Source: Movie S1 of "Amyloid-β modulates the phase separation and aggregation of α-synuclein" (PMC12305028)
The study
The authors mix purified human α-synuclein (αSyn) with variants of the amyloid-β peptide (Aβ) in a test-tube system without cells, and use confocal microscopy to follow how the two proteins behave together under conditions used to study liquid-liquid phase separation.

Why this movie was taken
It is a time-lapse of αSyn mixed with the 42-residue peptide Aβ42. αSyn is shown in red (1% labelled with AF647) and Aβ42 in green (10% labelled with AF488). The mix is in 50 mM Tris-HCl, pH 7.4, with 5% polyethylene glycol; a 10 µl drop is placed on a glass-bottom dish and imaged immediately. αSyn is at 100 µM; Aβ42 is probably 10 µM, as in the matching figure, but this is not stated for the movie. Single panel, both colours merged. No amyloid dye is described for this movie. No clock or scale bar is visible in the frames supplied, and the frame interval is not given.

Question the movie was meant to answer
When and where does each protein's signal appear and change over time, and how are the two signals arranged relative to each other?

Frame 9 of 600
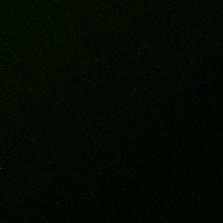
Two disordered proteins have just been mixed without cells, and almost all of both is still dispersed. αSyn, 140 residues long, has a lipid-binding N-terminal region, a hydrophobic, amyloid-forming middle and an acidic tail. Aβ42 is a short, sticky peptide; in other work it assembles at micromolar concentrations into oligomers and then fibrils, whose surfaces catalyse further nucleation. Polyethylene glycol crowds both, favouring contacts that can drive proteins into a dense liquid phase. In a related study using the same αSyn and polyethylene glycol concentrations, αSyn condensed without any Aβ (PMC12395293), so it may do so here unaided. The experiment asks whether Aβ42 changes that: which protein assembles first, and whether the other joins it, coats it or stays apart.

For now, Aβ42 gives mainly a faint, diffuse signal, as expected if it is mostly dissolved as monomers or assemblies too small to resolve. Its smooth gradient across the field is more likely uneven illumination or background than a protein-rich phase. One distinct Aβ42 particle drifts through in frames 6–7 and is gone by 8, so a few assemblies already float in the drop without settling; the fainter specks cannot be told from noise. αSyn shows no distinct signal, but it is surely present: at 1% labelling only about 1 µM carries dye, which when spread evenly may fall below the display range. Local enrichment should therefore reveal either protein.

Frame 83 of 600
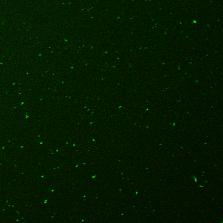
Aβ42 is gathering into particles first, while αSyn still shows no distinct enriched structures. Sparse Aβ42 specks become clear puncta around frame 46, then grow more numerous and brighter across the field. This fits many separate assemblies forming and growing by adding peptide or merging, although particles sinking from the drop into the focal plane would also raise the count. Several of the brightest stay in place from about frame 58, so these are probably stuck to or resting on the glass. They are too small to tell liquid droplets from oligomer clusters or short fibril clumps.

The diffuse Aβ42 signal also rises steadily. Since total peptide is fixed, this probably reflects labelled peptide or unresolved assemblies collecting near the glass, or a focus change, rather than more soluble Aβ42. The gradient persists through this rise, in keeping with uneven illumination or a tilted focal plane. The whitish puncta do not establish αSyn recruitment, because brightening and compression distort their colour.

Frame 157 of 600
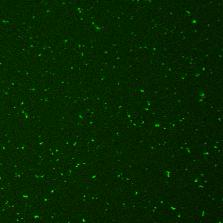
Aβ42 keeps accumulating as many small, separate particles instead of consolidating into a few large ones. Puncta become more numerous across the field, and new ones settle beside older ones to make pairs, irregular clumps and short rows. A curved row present by frame 95 is still recognisable now, its members separate and largely fixed. Freely moving liquid droplets that touched would be expected to fuse and round up, so this hints at solid-like aggregates, although adhesion to glass or gaps too small to resolve could also prevent fusion.

At least one bright clump appears between frames 145 and 157 where none was visible. That is easier to explain by a preformed assembly landing from solution than by gradual growth on the spot, so deposition probably adds to the count alongside any new nucleation. Not every arrival sticks: a bright clump lies against the row at frame 127 but is absent at 122 and largely gone by 132, so assemblies also pass through the imaged plane. The diffuse Aβ42 signal still rises. αSyn shows no distinct enrichment, so any early binding to Aβ42 remains below what this display reveals.

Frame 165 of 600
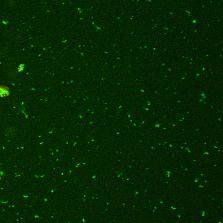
ΑSyn is now clearly enriched for the first time, in bodies far larger than the Aβ42 puncta and containing Aβ42 too. A roundish body appears at nearly full size by frame 161, and a smaller, irregular one by frame 162. Growth on the spot would have to be very fast. A faint blur near the smaller body's site just beforehand fits an assembly settling into focus, and the larger one slides toward the field's edge until frame 164 before coming to rest, so it was not anchored on arrival. Both probably formed higher in the drop, so my earlier "Aβ42 first" order holds only for the imaged plane.

The two signals largely overlap but unevenly: Aβ42 looks patchy, and an αSyn-rich fringe lies along one side of the larger body, though drift between channel scans could produce that. One possibility is an αSyn-rich droplet holding Aβ42 clusters; a mixed solid aggregate is another. Most small puncta still show Aβ42 without obvious αSyn.

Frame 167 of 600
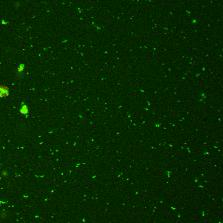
A third, compact body has joined the two mixed assemblies, again at full size between consecutive frames. It appears at frame 166 over an existing elongated Aβ42 clump and barely changes by 167, which favours a preformed assembly landing from above over growth on the spot. Older puncta still project from both ends, so it seems to have settled on or against them without absorbing them. It is rich in Aβ42, and αSyn signal inside it is about as strong as in the larger body's Aβ42-rich core. What it lacks is the αSyn fringe, so these assemblies probably differ in how much αSyn surrounds the Aβ42 more than in whether αSyn is present. Spill-over from the saturated Aβ42 signal could contribute to the apparent overlap.

All three bodies now hold position. The larger one's αSyn-rich fringe keeps to the same side, making motion between channel scans a poor explanation. Uneven mixing or an αSyn-rich region around Aβ42 clusters is likelier, although a fixed channel or focus offset remains possible. Persistent irregular outlines suggest stiff, possibly clustered material, but three frames cannot rule out slow liquid relaxation.

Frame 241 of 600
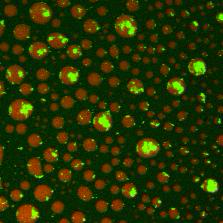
ΑSyn has now condensed into liquid droplets, and Aβ42 persists as separate, irregular clusters within or on them. Condensation entered from the side where the first mixed bodies landed, around frames 180–184, and swept across the field by about 236, leaving the largest droplets there and the smallest near the front. A gradient set by evaporation at the drop's edge, concentrating protein and polyethylene glycol, is one likely cause; in earlier work on αSyn alone, condensates formed at a drop's edge, and shrinking microdroplets condensed only after αSyn had become several-fold more concentrated (PMC9992821).

Aβ42 clumps kept landing ahead of the front, most already carrying αSyn signal. Some arrived almost bare and gained an αSyn coat only as droplets appeared around them. Others, such as the large clumps landing at frames 199 and 211, had or grew an αSyn rim while little or no free αSyn had condensed nearby. Some newborn droplets also started on Aβ42 puncta, more often than chance would give, though most did not. Aβ42 therefore probably gives αSyn a surface to condense on slightly early, while the front sets when the rest follows. Many droplets carry Aβ42 puncta at their rims, perhaps trapped at the interface.

Two clump-bearing neighbours merged at frame 231 into one αSyn body that keeps two distinct Aβ42 clumps. My earlier inference of stiffness thus fits the Aβ42 cores, not the αSyn around them.

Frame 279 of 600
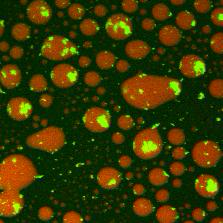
ΑSyn droplets are now coarsening mainly by coalescence, while Aβ42 clumps neither dissolve nor fuse with them. Neighbouring droplets merge and round up within a few frames, as liquids do. Two merged bodies low in the field are now caught joining through a neck. Some droplets around single clumps also enlarge without an obvious merger, so αSyn probably keeps condensing or redistributing between droplets.

One Aβ42 arc shows the contrast best. It sits at a droplet's edge, is covered when several droplets merge by frame 273, then is exposed at frame 279 as the αSyn body shifts, all without moving. It is therefore probably a solid stuck to the glass. My idea that rim puncta are trapped at the interface needs revising: at least some are surface-bound and stay behind when αSyn withdraws.

Several merged bodies taper toward Aβ42 clumps, one keeping this shape from frame 254, probably because the clumps pin their edges. The clump-free teardrop may simply be relaxing after a merger.

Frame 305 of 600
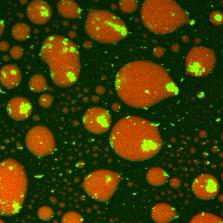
ΑSyn keeps coarsening by coalescence, and the Aβ42 clumps act as anchors that its liquid body must wrap around or leave. The clump-free teardrop rounded up within about two frames, confirming it was relaxing after a merger, and the necked pair low in the field has fused. In contrast, a bean-shaped body formed by frames 294–296 from clump-bearing droplets barely relaxes, consistent with pinned edges.

αSyn can also strip off Aβ42 and rewet it. At frame 298 the large central body fuses with a droplet holding a big clump; its αSyn is then drawn into the central body through a thinning neck that is broken by 301, leaving the clump nearly bare and in place. The central body rounds, then is drawn out again toward its own clump. By 305 the bare clump sits in a rounded droplet again, probably after an αSyn droplet moved in from the field's edge. αSyn's surface tension can thus overcome its hold on Aβ42 while the clump stays fixed.

Not every clump is rigidly fixed, however. During a merger near the top, an arc-shaped clump becomes an elongated streak by 296, so flow or capillary forces can probably deform or reorient loosely attached aggregates.

Small αSyn droplets now populate areas vacated by larger ones, suggesting renewed condensation, although settling could contribute.

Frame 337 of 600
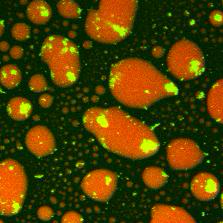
ΑSyn still flows and coalesces, and the Aβ42 clumps it covers now fix the shapes of the merged bodies. Two central droplets join at frame 308 with their clumps in almost unchanged positions; the fused body settles into an elongated shape within about two frames and does not round through 337, so those clumps probably pin both ends. Its neighbour is drawn into a longer neck as the αSyn bulk shifts away from its anchored clump.

Anchoring can fail: the teardrop near the top lets go of its clump at about 306, leaves it almost bare, and merges with the streak-bearing droplet by 309. In the upper right, αSyn slides across a nearly stationary clump, then enlarges at 327 by merging with a droplet that moves in from the field's edge. An Aβ42 rod lying along a droplet's rim swings outward as that edge recedes, suggesting a stiff, perhaps fibrillar, aggregate attached at one end.

Small αSyn droplets reappear across the nearly empty gap between large bodies from about frame 321, strengthening the case for renewed condensation, though settling remains possible. The large bodies also brighten in αSyn, as further accumulation would produce.

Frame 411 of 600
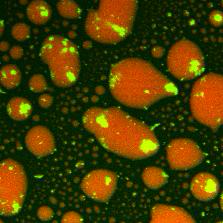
The αSyn phase makes one last clear move, then the whole system nearly stops. By frame 349 the droplet at the field's edge has spread inward, probably after a merger outside the view, and covered an Aβ42 clump that had been almost bare. The clump stays in nearly the same place inside it, again fitting a surface-bound aggregate wetted by liquid αSyn.

After that the new droplet's tip settles, and no merger or rounding is visible through 411. The necked and bean-shaped bodies, the notched one at the top and the pointed tip all keep their outlines, although a clump-free teardrop earlier relaxed within a few frames. Contact lines pinned on Aβ42 or glass could explain this, as could αSyn stiffening into a gel. Since the notch has no obvious clump at its corner, Aβ42 pinning may not be the whole story. Small droplets persist too, so redistribution between droplets has become slow.

αSyn signal in the bodies rises until about frame 360, later on one side of the field than the other, and then dims. Diffuse Aβ42 signal also dims and the bodies' edges begin to soften, so focus drift is likelier than dissolution; body areas change by only a few percent.

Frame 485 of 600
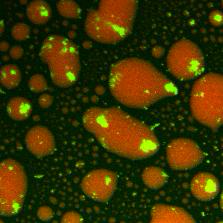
The two-protein system has stalled: αSyn bodies neither merge, round up nor spread, and the Aβ42 clumps inside them neither grow noticeably nor disperse. Even the protruding Aβ42 rod holds its angle. This extends the arrest, but does not show that αSyn has become solid, because separated droplets fixed to glass have no chance to fuse. The bean-shaped body's inward-curving waist and the top body's notch are more telling. Anchoring by Aβ42 clumps at the ends would not by itself keep these edges concave, so pinning along the glass or gelation is probably also involved.

Small αSyn droplets persist beyond narrow clear zones around several large bodies. These zones may record earlier αSyn uptake or capture of small droplets, but they do not visibly widen now, so net transfer is slow.

αSyn signal keeps fading, unevenly, without matching shrinkage. Diffuse Aβ42 signal fades with it and the bodies' edges soften further, which favours a drifting focal plane, with bleaching as a possible contributor. With no amyloid dye, slow conversion of αSyn within the droplets could go unseen.

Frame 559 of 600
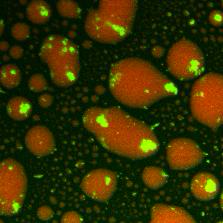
The system stays arrested. No αSyn body merges, splits or rounds up, and the teardrop's neck, the bean-shaped waist and the top body's notch keep their outlines. The arrest has now lasted about 200 frames, whereas a clump-free teardrop earlier relaxed within a few, so pinning, gelation or both must be persistent. These frames cannot separate them; photobleaching recovery inside a droplet would test whether αSyn still moves.

Aβ42 and αSyn also remain segregated. The Aβ42 clumps keep their sharp, irregular edges inside αSyn, with no visible dissolving or spreading, as expected of solid aggregates, although saturated signal could hide slow exchange. The protruding Aβ42 rod and the exposed clumps at the upper right gain no visible αSyn coat. Aβ42 surfaces therefore no longer collect resolvable αSyn from the surrounding solution, probably because that solution is now close to balance with the droplets.

αSyn and diffuse Aβ42 signals both recover slightly near frame 500 before dimming again. Bleached dye would not recover everywhere at once, so focus or illumination changes explain at least part of the fading; the bodies barely shrink.

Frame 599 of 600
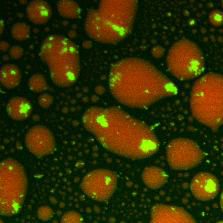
The system ends the movie arrested: from 559 to 599 no αSyn body merges, rounds up or shrinks noticeably, and the Aβ42 clumps and protruding rod keep their shapes and positions. The αSyn droplet at the field's right edge and its clump-bearing neighbour come closest to testing fusion. They stay separated by a sliver of solution, with Aβ42 particles at the neighbour's rim. Pinned edges could hold them apart, and the particles might act as spacers, so this near-contact does not prove that αSyn has gelled. In a second recording from the same study, two αSyn bodies that did touch kept a neck for more than 100 frames, which makes solidification plausible here.

Over the whole movie, Aβ42 particles gathered in the imaged plane first, then mixed clumps landed, and αSyn condensed into liquid that wetted and surrounded many of them without visibly dissolving them. The result is solid-like Aβ42 clumps inside or at the rims of αSyn droplets, whose shapes they help pin. αSyn rims on some clumps ahead of the free droplets suggest that Aβ42 promotes condensation locally. αSyn can also condense without Aβ under similar conditions (PMC12395293), so the size of that effect needs a matched αSyn-only control, and conversion to amyloid needs a readout.

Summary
ΑSyn and Aβ42 form different kinds of assembly in the same crowded mix. Aβ42 gathers first in the imaged plane: puncta are clear by about frame 46, then multiply, cluster and largely stay put, as expected of solid-like aggregates collecting on glass. αSyn becomes visibly enriched at frames 161–167, in mixed bodies that probably formed higher in the drop and settled. From about 184 to 236 a condensation front crosses the field. αSyn forms liquid droplets around many Aβ42 clumps, with rims on some before free droplets appear nearby, and also away from large ones.

From 241 to about 349, αSyn droplets coalesce and round up, wetting, leaving and rewetting Aβ42. The clumps do not visibly dissolve; several probably pin droplet edges, while others shift or deform during mergers. Small αSyn droplets reappear in vacated areas, probably by renewed condensation. After a last spread by frame 349, the system stays arrested through 599, by pinning, gelation or both. αSyn signal peaks near 360, then dims along with diffuse Aβ42 signal while droplet edges soften and sizes nearly hold, so focus drift is likelier than dissolution.

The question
The movie answers this partly. In the imaged plane, the visible order is clear: Aβ42 puncta first (frames 46–157), then bodies carrying both signals (161–167), then widespread αSyn droplets (from about 184, across the field by about 236). The late arrangement is also clear: compact, irregular Aβ42 clumps lie within or at the rims of larger αSyn bodies, and some Aβ42 remains outside (279, 411, 599). The signals therefore share bodies without mixing evenly.

True onset times stay uncertain, because αSyn is sparsely labelled, early signal is dim and assemblies arrive from above. A single plane cannot prove that every clump is enclosed, and the merged display cannot measure dilute Aβ42 inside droplets or fully exclude spill-over in saturated clumps. αSyn condenses without Aβ under similar conditions (PMC12395293), so Aβ42's effect on timing needs matched αSyn-only and Aβ42-only controls.

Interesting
1. αSyn bodies stop relaxing after about frame 349, even those with a concave waist or notch, although a clump-free teardrop earlier rounded within a few frames. This could mark gelation or contact-line pinning. In another recording from the study, two touching αSyn bodies kept a neck, which favours solidification there. I am confident of the arrest but unsure of its cause here. Photobleaching recovery, droplet fusion with tweezers and passivated glass would separate these, and an amyloid dye would test for conversion.

2. αSyn partly wets Aβ42: teardrops stay drawn to clumps, yet a merger can strip αSyn from a clump within three frames (298–301), and the rod projecting from a droplet's rim gains no visible coat. Aβ42 aggregates may anchor αSyn liquid selectively, depending on their structure or glass attachment. I am fairly confident of anchoring, less of selectivity. Z-stacks with preformed fibrils, oligomers and inert beads, on passivated glass, would test it.

3. αSyn condensation swept in from one side, but some Aβ42 clumps carried αSyn rims ahead of nearby free droplets, and newborn droplets started on Aβ42 puncta about four times as often as chance. Evaporation may concentrate αSyn toward its threshold, as it condenses at drop edges and on concentration in other work (PMC9992821), while Aβ42 surfaces lower the barrier locally; binding of αSyn to Aβ42 fibrils has been inferred elsewhere (PMC12519046). The front and early rims are clear; their causes are inferred. Sealed or oil-covered drops, with and without Aβ42, would test it.

